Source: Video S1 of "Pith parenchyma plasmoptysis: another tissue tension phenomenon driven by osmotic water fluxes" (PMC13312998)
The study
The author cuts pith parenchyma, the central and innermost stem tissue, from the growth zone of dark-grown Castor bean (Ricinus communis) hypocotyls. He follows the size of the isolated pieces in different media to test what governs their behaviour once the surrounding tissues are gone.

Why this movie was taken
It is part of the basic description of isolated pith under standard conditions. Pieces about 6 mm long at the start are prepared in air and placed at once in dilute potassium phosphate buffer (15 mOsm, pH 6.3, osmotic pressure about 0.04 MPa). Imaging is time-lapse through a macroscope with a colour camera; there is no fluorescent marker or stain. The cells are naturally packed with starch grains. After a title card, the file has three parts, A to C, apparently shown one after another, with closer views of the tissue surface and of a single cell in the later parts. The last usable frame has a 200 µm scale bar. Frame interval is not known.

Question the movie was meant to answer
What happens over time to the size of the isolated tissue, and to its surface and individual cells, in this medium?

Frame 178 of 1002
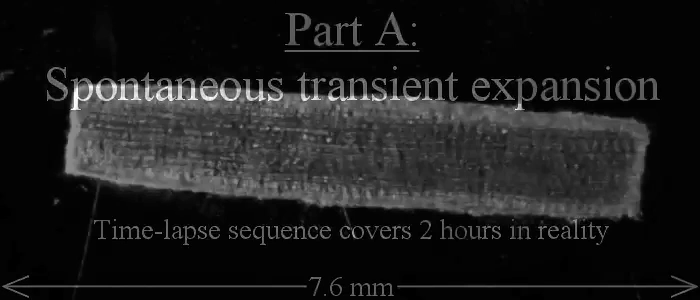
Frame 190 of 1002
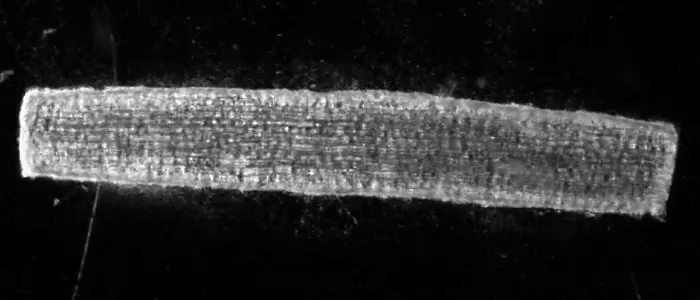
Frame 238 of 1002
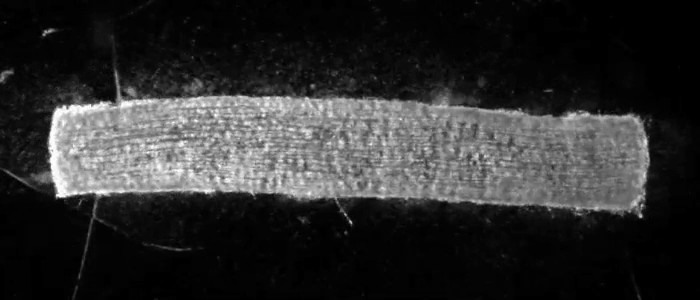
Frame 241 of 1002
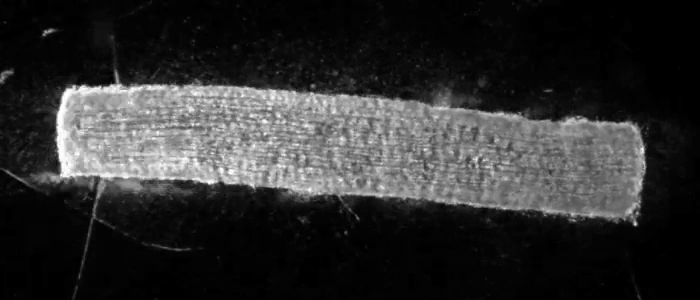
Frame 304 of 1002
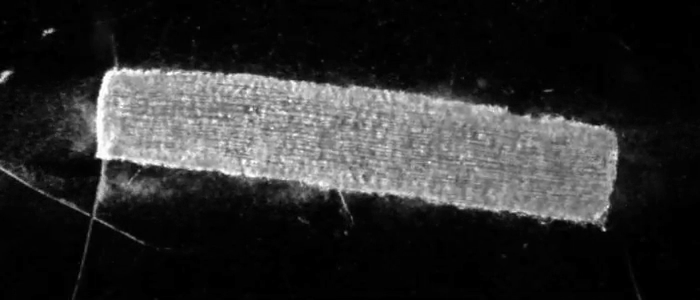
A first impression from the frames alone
The pith lengthens evenly but collapses from its ends inward. Extension is nearly uniform along each piece. Contraction is not: in part A, at frame 238, one end region had shortened by about 20% and the opposite half by 11-13%, while the region between them had lost only about 5% and caught up later. In part B the ends shorten while the middle keeps its peak length. If each cell simply burst at a critical stretch, evenly stretched tissue should fail evenly. The ends-first order suggests something that starts at the cut faces, such as wound damage, solute loss, load shed from failed cells, or earlier water access. Which of these acts is a guess.

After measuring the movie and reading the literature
Soaked stem pith shortens first near its ends
In both submerged castor-bean pith pieces filmed (2 of 2, all 4 ends), the tissue stretched evenly but then began to shorten sooner near its cut ends than in its slowest middle part, an order that a third piece wetted by a drop did not show at both ends and whose cause is untested.

First, what is missing. No movie has sealed ends, a burst marker or known orientation, so the cause is untested. The only partial test, the drop-in-oil film (S2), did not show the pattern at both ends.

Castor-bean pith placed in dilute buffer lengthens, then shortens. The paper attributes the shortening to bursting of over-filled cells and follows whole-piece length only. Do all regions shorten together?

Tracking surface texture shows that lengthening is even in both submerged pieces: every segment starts at 0.84-0.87 of its peak. Shortening is not. In part A at frame 239 five windows stand at 0.86, 0.88, 0.92, 0.96 and 0.84 of peak, and all reach about 0.76-0.80 by frame 303. In part B at frame 577 they are 0.91, 0.99, 1.00, 0.95 and 0.79. Both halves agree, and artificially uniform shrinkage came back even. So end zones lead the slowest interior zone at 4 of 4 ends in 2 of 2 pieces.

"From the ends inward" is too strong for all of them. Only the 2 right ends show shortening travelling steadily to about 2.6 mm. On A's left, a patch 2.6 mm in shortens as early as the end; on B's left only the outermost zone shortens before the film stops.

In S2, a drop wets the middle first. At frame 723 the right-end window is at 0.96 when the others are 0.83-0.91, so this cut end lags. Tissue 1.2-1.8 mm from the left leads modestly. An artificial both-ends pattern put into this film was recovered, so the lag is not a tracker failure, although refraction at the drop edge may distort it and the extreme left is hidden. S3 never collapses.

The flanks are cut as well, so cut faces do not single out the ends. My preferred inference is surface-first bursting: burst flank cells are held long by turgid neighbours, but not near a free end. Flank starch at peak length and bulging end faces fit. The 2.6 mm depth at B's right, over twice the piece's width, and the lagging S2 end do not. An axial gradient or failure spreading along cell files remains possible. Water entering earlier at the ends is disfavoured by even stretching.

The paper says cells do not all burst together, not where shortening begins; none of Figs 1-4 shows it. The nearest opened papers report clustered or running bursts in cherry. What is new is a spatial order in two pieces.

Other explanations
1. Self-spreading failure from the transverse cuts (load or contents passed to neighbours), about 0.20. For: at 2 of 4 ends the 7% level advances about 2 mm in roughly 12-18 min, if frames are evenly spaced in time. Against: not at the other 2 ends; in S2 the right end lags.

2. Axial gradient in wall strength or osmotic content, about 0.15. For: the right end shortens more in 2 of 2 S1 pieces (0.72 v 0.74, A frame 375; 0.69 v 0.82, B frame 581), and S2 leads on one side only. Against: alone it predicts one end first, not both; orientation is unknown.

3. Earlier water access at the ends, about 0.12. For: the S2 right end, at the drop's margin at frame 579, lags (1.03 at 675 when the rest is 0.95-0.97). Against: S1 extension is even, with at most a slight right-end lead in B at 513 (0.94 v about 0.91); the S2 tissue beside the left end, which was outside the drop longest, modestly leads. Refraction at the drop edge weakens both S2 points.

4. Wound damage at the transverse cuts alone, about 0.07. Against: the flanks are cut too (Methods), and the S2 right end, also cut, lags.

5. Tracking, tilt or bending artefact, about 0.03. Against: even synthetic control, agreeing halves, onset before bending.

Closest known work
PMC13312998 (source, opened): same tissue and movies, bursting and asynchrony stated; no axial order.

PMC6588568, Localized bursting of mesocarp cells triggers catastrophic fruit cracking (passages read), nearest in mechanism: bursting starts at a local defect and runs as a "zipper" by stress and malic acid. Differs: cherry fruit, crack opening.

PMC8990966, Sweet cherry flesh cells burst in non-random clusters along minor veins (passages read), nearest in set-up: cut tissue in water bursts in clusters about two cell diameters apart. Differs: clusters follow veins; no strain map.

Left as new: only the axial order of shortening in two submerged pith pieces. That exposed plant tissue bursts non-uniformly in water is known. PMC8330803 and PMC9923213 were search hits, not opened. Seven searches found no ends-first collapse of pith or stem tissue; the old plasmoptysis and tissue-tension literature is mostly outside the searchable set.

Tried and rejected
- Mask-based end stubs (22 px): starch enters the mask on the left.
- Widths: first saturated at the 81-px strip, then too noisy, so flank-first failure is untested.
- S2 tracking from frame 579: rejected, drop still spreading and ratios up to 1.6. Restarted at frame 627, then checked with injected profiles; injected uniform shrinkage came back as 0.87-0.91 against a truth of 0.89.
- My first draft called S2 shortening "nearly even". A check corrected this: the left side leads modestly and the right end lags.
- S2 extreme left: not measured because of glare and the water-oil edge.
- Diffusive versus constant-speed travel: undecided, frame spacing in time is undocumented.

